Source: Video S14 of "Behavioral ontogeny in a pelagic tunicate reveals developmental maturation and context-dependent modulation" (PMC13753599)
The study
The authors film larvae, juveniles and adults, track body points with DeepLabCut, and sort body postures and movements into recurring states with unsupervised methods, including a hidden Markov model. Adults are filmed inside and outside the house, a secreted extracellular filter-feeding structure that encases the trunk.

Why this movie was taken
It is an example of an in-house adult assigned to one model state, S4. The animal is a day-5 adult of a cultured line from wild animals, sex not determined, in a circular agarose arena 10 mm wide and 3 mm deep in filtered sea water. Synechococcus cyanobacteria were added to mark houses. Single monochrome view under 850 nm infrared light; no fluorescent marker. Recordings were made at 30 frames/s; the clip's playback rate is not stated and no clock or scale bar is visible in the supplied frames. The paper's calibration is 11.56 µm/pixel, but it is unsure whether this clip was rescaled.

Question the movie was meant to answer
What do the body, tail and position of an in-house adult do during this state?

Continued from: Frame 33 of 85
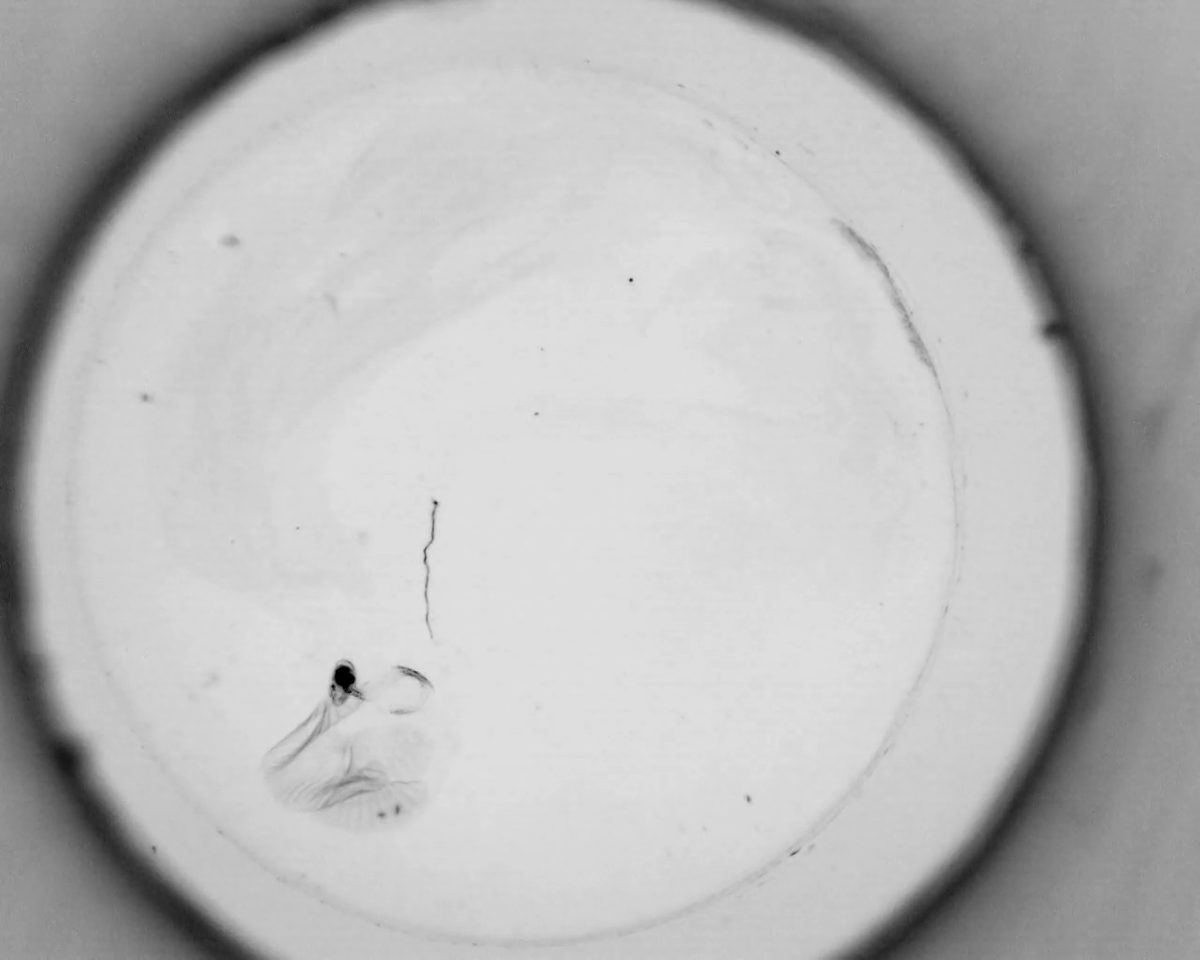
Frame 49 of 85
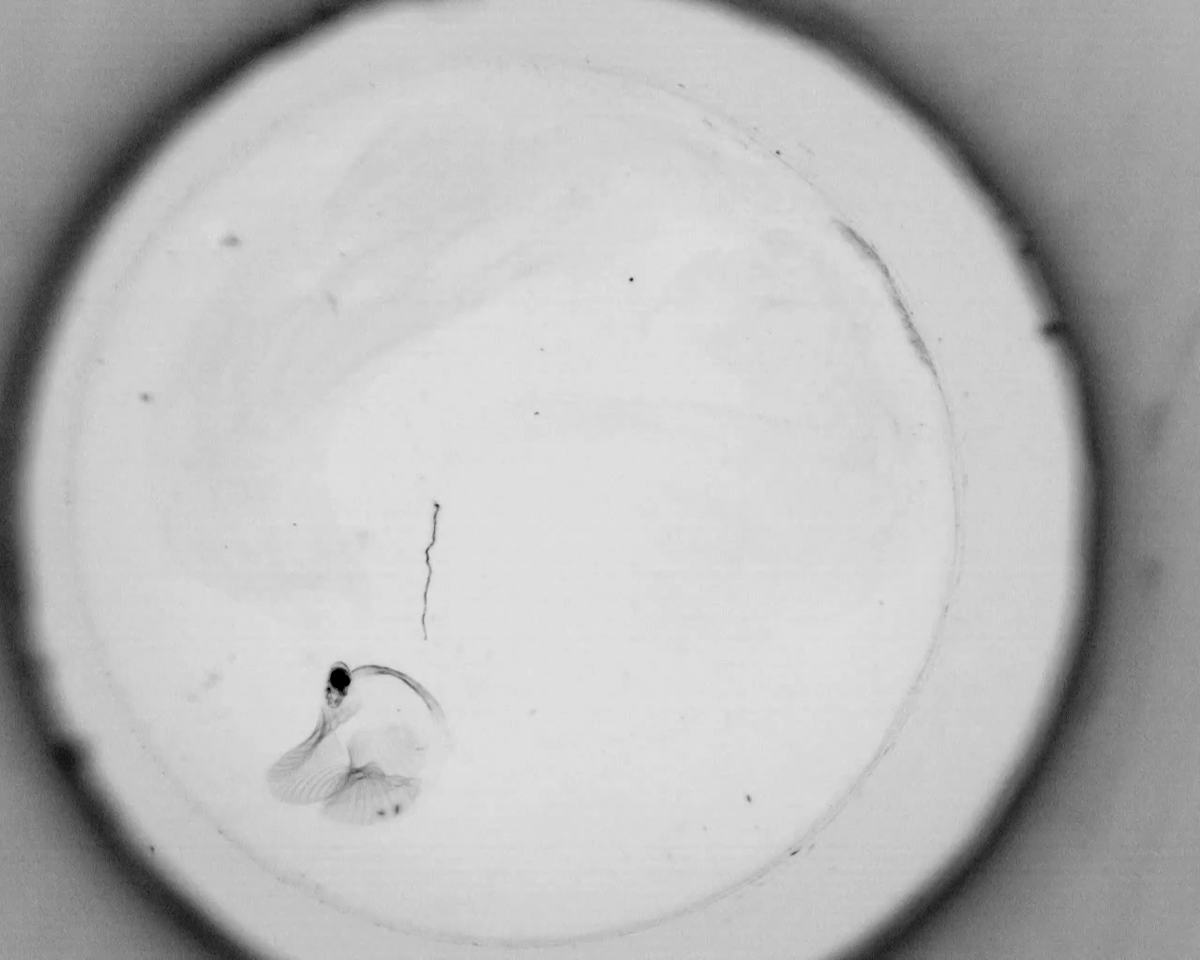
The animal has stopped pumping and its filters have partly collapsed. The bend that had just begun beside the pharynx did not travel on: within a frame the tail base swung back to the gut side, and within three or four frames the whole tail settled into one smooth arc over the filters. It has held this shape for more than two beat cycles, so this is an arrest, not a stroke reversal. Either sustained tone in the muscle on the inner side of the curve or passive stiffness of the notochord could hold the arc.

The water responds at once. The free particle that had been creeping toward the animal halts as the beat stops, then from about frame 40 moves slowly back; particles farther away stall or slow. This is the best evidence here that the beat moved water and that some now leaks back. In *O. dioica* filmed with tracer particles, flow likewise stops at an arrest and reverses once the tail leaves its seal in the tail chamber, depressurising the house (PMC10688231).

The filters lose shape more slowly: the spread strands near the mouth draw into one narrow cord, and the ribbed bands pinch at their centre into pleated fans. Elastic mesh no longer held open by pressure would do this. The trunk stepped about 45 µm toward the filters as the beat stopped, then began to creep back. Such arrests, followed by reinflation, are thought to loosen trapped particles and pass them toward the mouth.

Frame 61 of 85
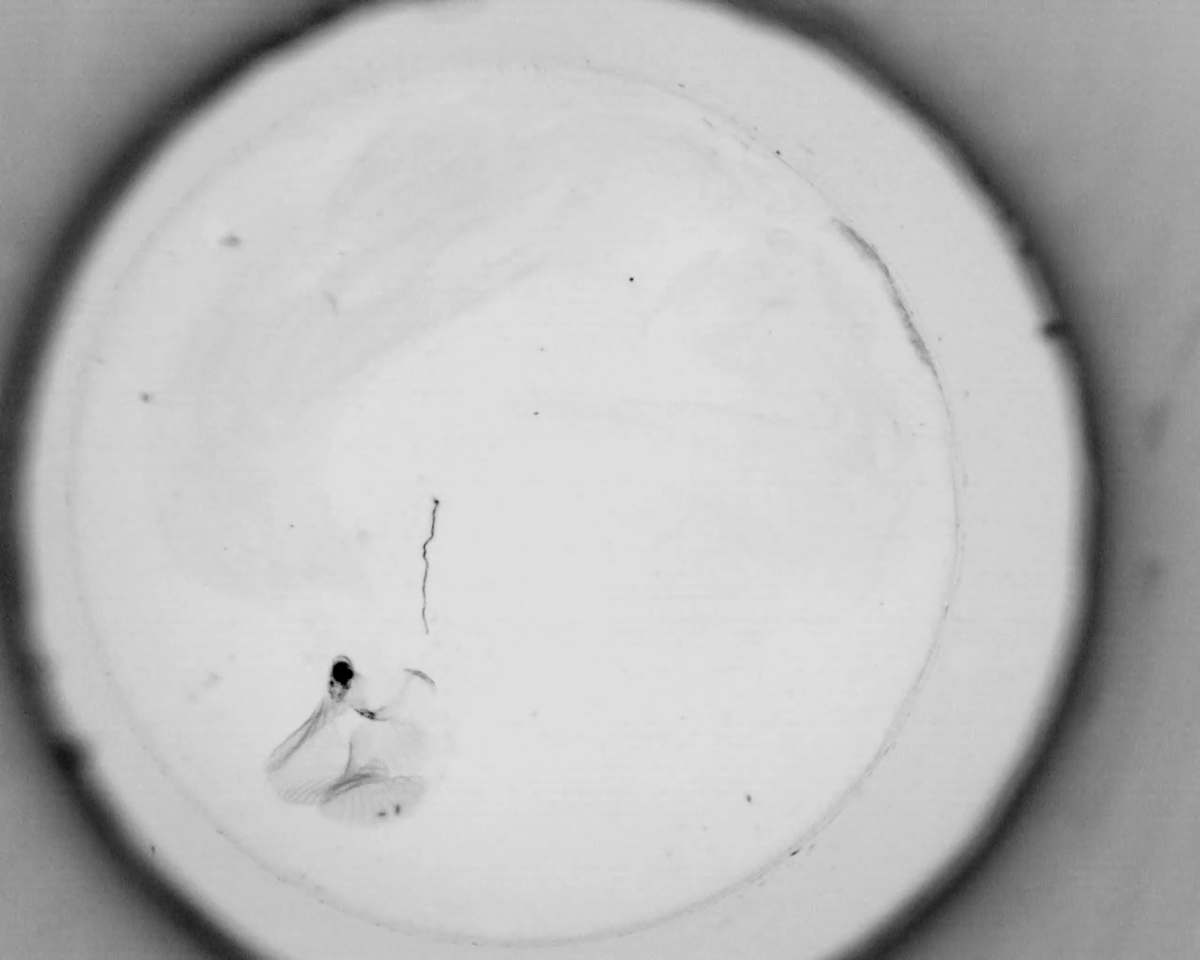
The animal has resumed pumping, faster than before, and its filters are re-expanding. The first bend appeared beside the pharynx at frames 50–51 while the outer tail still held the arc, and only then ran outward. Starting from a still tail, this shows directly that bends travel from base to tip. The first cycle took nearly six frames, but the next ones took only about three and a half, roughly 8–9 beats per second if each frame is one original exposure, against 6.5 before the arrest. The motor rhythm has therefore overshot, perhaps from a rebound in the tail's pattern generator or from lighter load on the slack house.

As the beat continues, the narrow cord near the mouth opens into straight, paired strands, and the pinched centre of the ribbed bands stretches into a broader, arched fold. Returning tail-driven pressure is probably spreading the elastic mesh. The shape changes over several beats, suggesting that water refills the house gradually. The free particle on the gut side agrees: its backward creep ends around frame 54, as the first bend reaches the tail's end, and it is drawn toward the animal again.

The trunk has moved about 75 µm away from the far filters, whose dark particles stay put. The near end of the loose strand shifts about as much, so the invisible house wall may be carrying it. The animal still makes no appreciable journey across the arena.

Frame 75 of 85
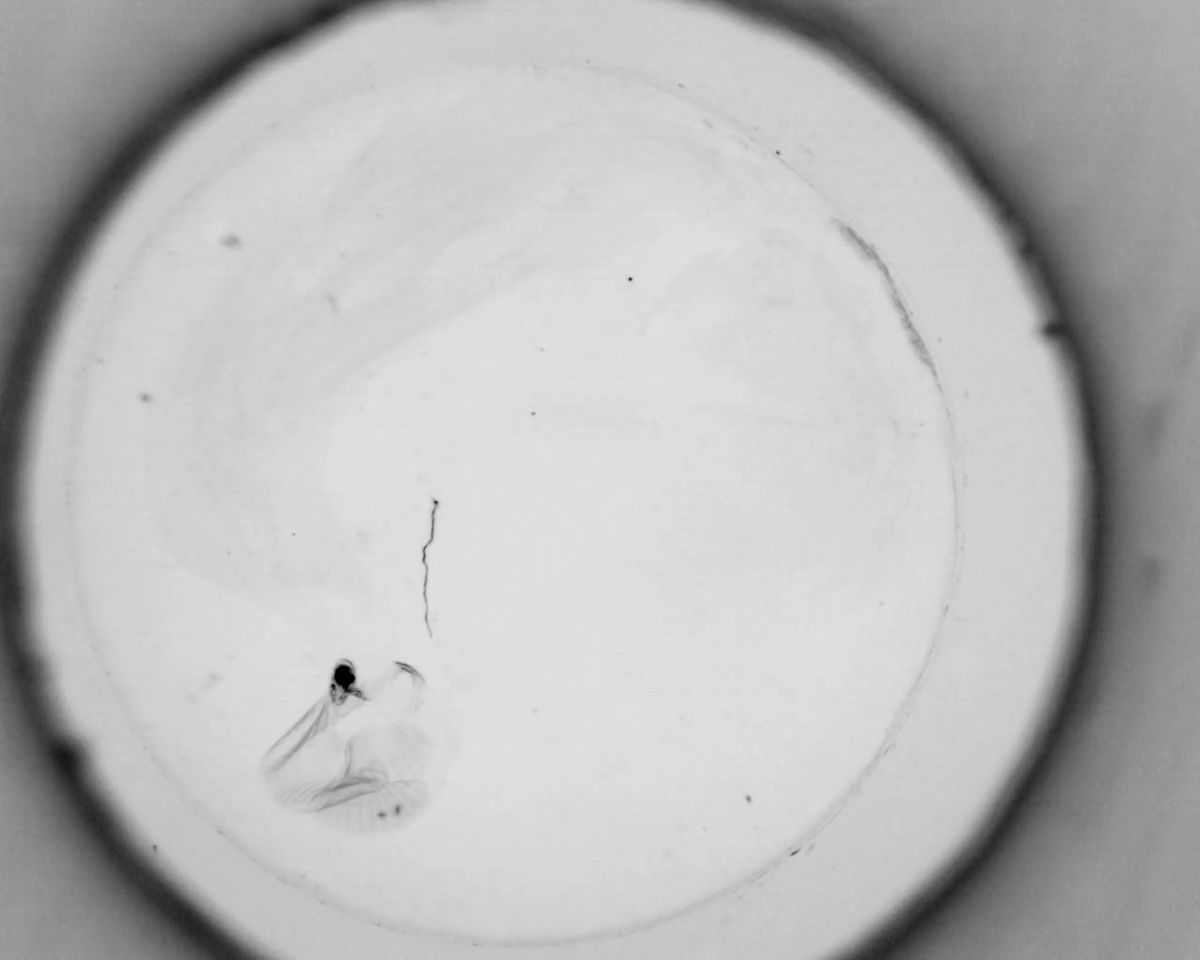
The animal keeps pumping, but its beat slows as the filters fill. The tail still forms each bend beside the pharynx and passes it tipward. A bend that recurred every three and a half frames soon after the restart takes about four by frames 65–72 and about four and a half by now, so the rate falls from roughly 8–9 to below 7 beats per second if each frame is one original exposure. Either the motor rhythm is settling after its rebound, or rising pressure in the house is loading the tail.

The paired strands near the mouth have separated into a wider channel, and the arched fold in the ribbed bands has opened into a longer, flatter double band. Probably each beat adds water and pressure, spreading the elastic mesh against leakage through its pores. The free particle on the gut side has moved toward the animal faster than at any time before, about one and a half times its speed before the arrest. That would fit a partly empty house taking in more water than leaves it, together with the faster beat.

The trunk has settled back about 40 µm toward the filters, while the dark particles on the far filter stay put. This weakens the suggestion that an expanding house wall was simply carrying the trunk outward; changing filter tension or thrust may contribute. The animal still does not travel appreciably, and particle capture remains unseen.

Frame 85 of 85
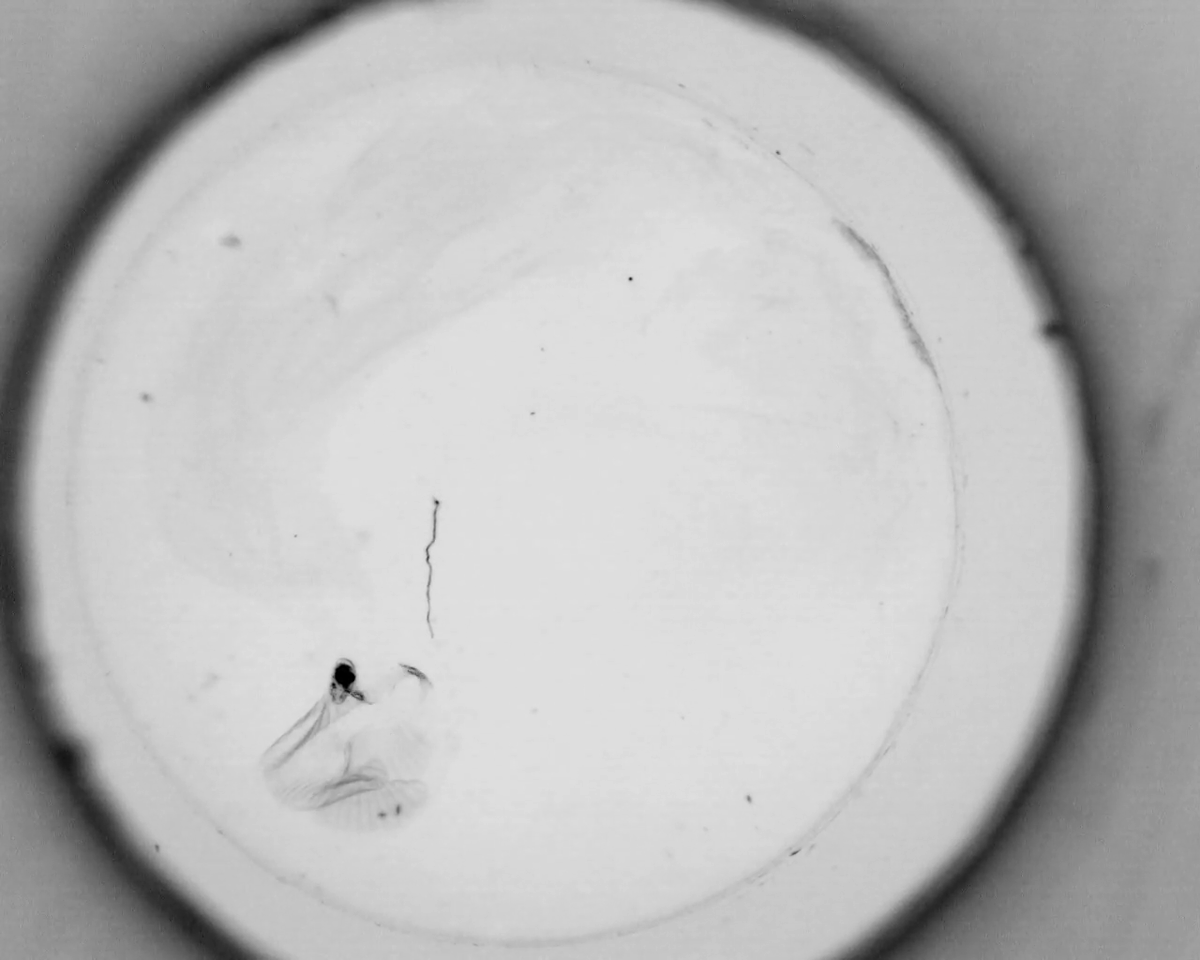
The animal ends the clip still pumping, with its house probably close to its working shape again. New bends keep forming beside the pharynx, run to the tail tip and are replaced by the next. A bend now takes nearly five frames to recur, roughly 6 beats per second if each frame is one original exposure, so the beat has settled at or slightly below its rate before the arrest.

The paired strands near the mouth keep their wide separation, and the ribbed double band, drawn long and flat while the beat was fast, has eased back toward its shape at the start of the clip. The free particle's approach has also slowed, to less than half its earlier speed. Refilling is therefore probably almost complete, with elastic mesh and leakage nearly balancing the pressure from each beat.

The trunk and the filter's dark particles hold position. In this example of S4, the adult stays in place, pumps, pauses once with its tail arched and filters slack, then resumes. Whether the model assigns that whole sequence to one state cannot be judged from the clip. Water movement outside the house follows the beat and the pause, but feeding remains inferred.

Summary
The in-house adult runs a pump: alternating muscle contractions bend the notochord-stiffened tail, and waves travelling tipward move water and keep the house's elastic filters spread. From frame 1 to 33 the tail beats steadily, one cycle per 4.6 frames, while trunk and filters hold position and free particles outside drift; the clearest one, nearly 2 mm away, creeps toward the animal. At frame 34 a new bend is abandoned, the trunk steps about 45 µm toward the filters, and the tail settles into one smooth arc held to frame 49. The nearby particle halts at once and then moves back, and the filters draw in. From frame 50 bends start again at the base. After a slow first cycle the beat overshoots to one cycle per three and a half frames, then slows to nearly five as the filters refill; by frame 85 they closely resemble frame 1. If each frame is one original exposure, the clip lasts about 2.8 s, the pause about 0.5 s, and the beat runs at about 6.5 per second before the arrest, 8–9 after restart and 6 at the end. The bend spreading outward from a still tail at frames 50–55 makes the tipward direction secure, and *O. dioica* pumps at similar rates elsewhere (PMC10688231), so undersampling is unlikely. Flow inside the house and feeding are not resolved.

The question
In this example the tail beats with tipward waves, pauses once in a fixed arc over the filters (frames 34–49), then resumes. The trunk keeps nearly the same orientation while beating, shifts slightly toward the filters at the pause, overshoots the other way near frames 59–67 and returns. The animal stays in one place in the arena. The movie therefore answers the question clearly for this one bout's visible movements, but only partly for S4. No state label appears in the frames, so S4 could describe the beating, the arrest or the beat–pause–beat sequence. Two other in-house clips from the same paper (files mmc23 and mmc24) also contain arrests, so an arrest alone may not define S4. The clip's numbering is also uncertain, and one animal cannot show what is typical.

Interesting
1. When the tail stops, the trunk shifts and the nearby particle halts within a few frames, the particle reverses only from about frame 40, and the filters draw in until about frame 49. This order matches the stop, then backflow, described when the tail first stays on and then leaves its seal in the tail chamber (PMC10688231). The timing is fairly certain; whether the tail left a seal here is not visible. Tracers inside the tail chamber with high-speed imaging could test it.

2. The beat restarts about 30% faster than before and slows back while the filters refill. A lightly loaded tail may beat faster in a slack house, or the rhythm generator may rebound after a pause; the clip cannot separate these. A second in-house animal from the paper (mmc23) also beats somewhat faster just after a shorter arrest, so I am moderately confident the overshoot is real. Comparing restart rates after short and long arrests, and in punctured houses, would separate load from rebound.

3. The loose strand outside the visible filters moves with the trunk: both ends shift toward the filters at the arrest, and at restart its near end overshoots the other way before returning by frame 85. It may touch the invisible house wall, or respond to flow. My confidence is low. Dyeing the house wall and tracking neighbouring free particles would separate these.

